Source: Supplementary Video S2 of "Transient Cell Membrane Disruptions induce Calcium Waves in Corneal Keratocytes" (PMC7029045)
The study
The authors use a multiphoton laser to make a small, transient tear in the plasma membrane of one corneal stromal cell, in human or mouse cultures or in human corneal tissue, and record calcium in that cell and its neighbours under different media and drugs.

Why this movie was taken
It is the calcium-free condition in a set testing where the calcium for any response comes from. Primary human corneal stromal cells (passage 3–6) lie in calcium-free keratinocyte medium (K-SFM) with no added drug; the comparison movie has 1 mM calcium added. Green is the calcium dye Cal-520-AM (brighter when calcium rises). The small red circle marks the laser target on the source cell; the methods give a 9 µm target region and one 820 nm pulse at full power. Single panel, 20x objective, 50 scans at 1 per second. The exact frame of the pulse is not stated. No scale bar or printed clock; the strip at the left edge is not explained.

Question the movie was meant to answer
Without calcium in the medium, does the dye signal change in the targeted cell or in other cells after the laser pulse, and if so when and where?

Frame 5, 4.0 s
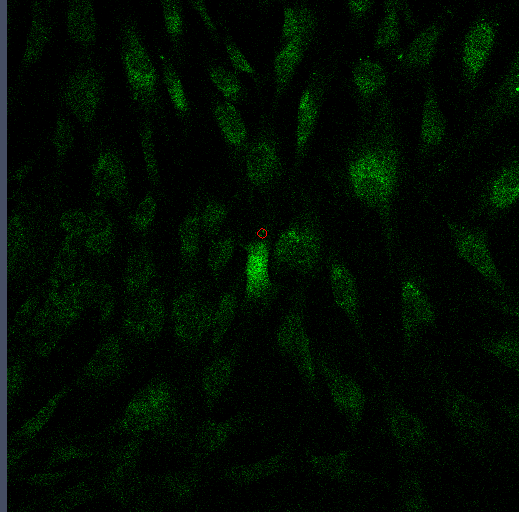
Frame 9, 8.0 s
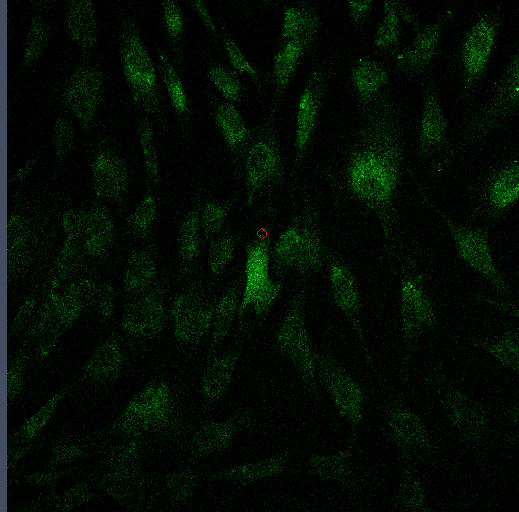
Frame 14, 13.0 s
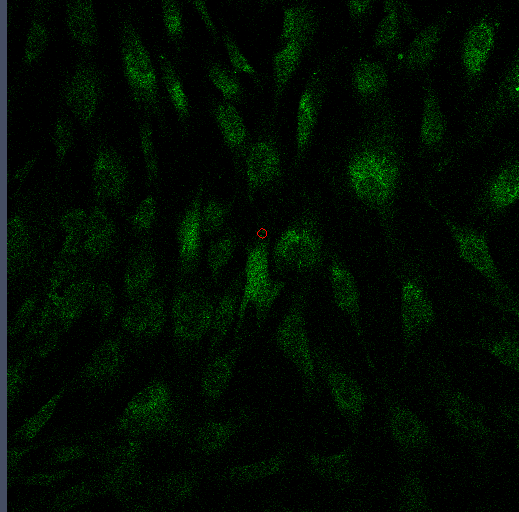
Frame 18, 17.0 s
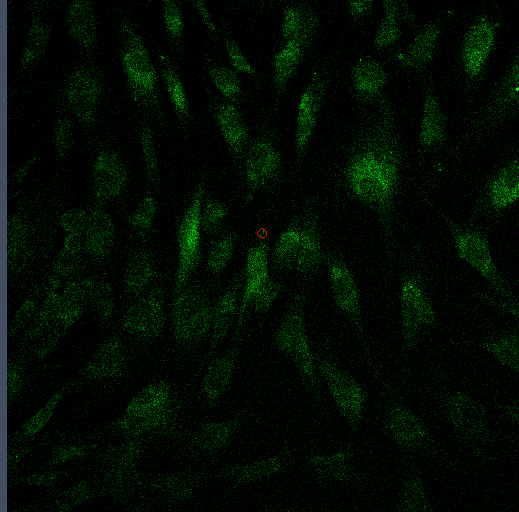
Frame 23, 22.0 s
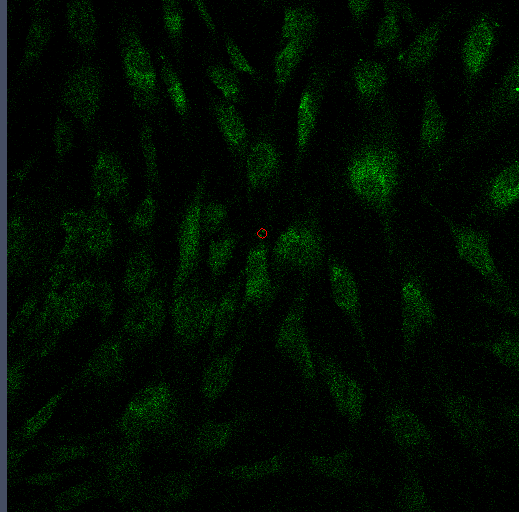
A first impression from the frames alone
The two neighbours respond in reverse order of distance: the farther about 12 s before the nearer. Frames: the farther cell creeps up from 3-4 s, rises steeply at about 10-11 s and peaks at about 15-17 s. The nearer cell creeps up only from about 15 s, rises steeply from about 23 s and peaks at 28-29 s. Established: a factor diffusing from one point reaches nearer cells first and at higher concentration. Inference: either receptor or IP3 sensitivity differs strongly between cells, or the first responder passes the signal back toward the wound. The second cell's foot starts as the first cell peaks, which fits relay but may be coincidence. Independent spontaneous transients are not excluded with a single baseline scan.

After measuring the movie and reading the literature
A farther neighbour answers the wound first
After one corneal cell was punctured in calcium-free medium, only two neighbours clearly lit up, and the farther one did so about 13 seconds before the nearer one; why is untested.

What could not be tested comes first: no unwounded baseline, no measure of each cell's sensitivity and no blocker in this field. The cause is therefore open; the order of events is not.

When one corneal stromal cell is punctured in calcium-free medium, it brightens between the first two scans and two neighbours then respond clearly. Both, 2 of 2 in this one wound, break the distance order. The spindle-shaped cell, about 73 px away, reaches half its rise at 12.4 s; the smaller cell, 44 px away, does so at 25.2 s. Each rises more than threefold after a shallow foot of about 20%. Measuring from the source cell's outline leaves the order unchanged (gaps 42 and 5 px). Glare is excluded: the late cell stayed flat beside the bright source and climbed while the spindle faded. The rest of the field was steady.

The other movies give limited support. In calcium-free mouse cells (S7), one nearer neighbour clearly fires after two farther ones. In S1 a near cell half-rises 16 s after a distant one, but crosses +50% only 2 s later, so I do not count it. With apyrase (S20) the nearer cell is first. S4 and S15 are not clean tests. So 1 of 5 repeats clearly.

My preferred explanation is that neighbours differ in readiness to fire. Thapsigargin nearly abolishes the calcium-free human response, so stores supply it, and cell states with different IP3-receptor sensitivity are known. A sensitive far cell could then fire before a reluctant near one, and some near cells would stay silent, as seen. This is inference.

Two measurements pull toward relay instead: the second cell's foot starts as the first peaks, and it ignites first on the side facing that cell, by about 1.4 s. It is one pair, and nucleus or store position could give the same pattern. Spontaneous firing is less likely, since both responders lie among the few cells near the wound, roughly a 1% coincidence, post hoc.

The paper counts responders and integrates curves. Its Fig. 2a still of this field already shows the farther cell lit and the nearer dark, and Fig. 1b shows staggered curves; no response order is discussed in the passages read. Figs 3-11 were not viewed. Variable single-cell responses to wound-released ATP are published. This is a real but small new instance of that heterogeneity; plotting latency against distance over the authors' 30 wounds would show whether it is general.

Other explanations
1. Relay back toward the wound (spindle triggers the smaller cell), about 20%. For: second foot from about 15 s as the first peaks; outlines 9.5 px apart; spindle-facing side leads by 1.4 s. Against: one pair; that lead may reflect nucleus or store position; the cell is closer still to the source (5 px); the upper-left neighbour stays silent.
2. Independent spontaneous transients, about 8%. For: one pre-wound frame, no unwounded movie; the far early responders in S1 could also be spontaneous. Against: both transients lie among 6 of about 51 detected bodies within 75 px (about 1% for a random pair, post hoc, count approximate), nothing comparable elsewhere.
3. Hidden process or out-of-plane contact giving the spindle a shorter path, about 6%. No link is visible in the log-mean image; the paper says connections were not always obvious.
4. Artefact, under 1%.

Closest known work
Nearest opened: PMC4686426 (passages): ATP-dependent single-cell calcium responses to a wound, graded with distance but highly variable; large wound, amplitude rather than latency.
PMC5199124 (opened, passages): ATP calcium responses sort into cell states with different IP3-receptor sensitivity; no single-cell wound or order.
PMC5640625 (opened, passages): astrocyte waves; distal amplitude uncorrelated with distance; no latency reversal in passages read.
PMC11023258 (opened, passages): same injury in corneal epithelium; no response order in passages read.
PMC7029045 (source, opened): same movie, order not analysed in what was read.
PMC5553643: abstract only.
Left as new: one wound in calcium-free human stromal cells in which the two responders fire in reverse distance order, with a clear parallel in one mouse movie. The search was limited to titles and abstracts.

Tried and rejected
Glare as source of the feet (rejected); field-wide brightness change (rejected); distance from the source outline (order unchanged); a latency-distance law (no significant correlation in S1, S7, S15, a check, small and imperfect samples); S1 as a clean repeat (withdrawn: the gap shrinks from 16 s at half-rise to 2 s at +50%); ignition side as proof of relay (suggestive only). Searches found no direct report of reversed order.

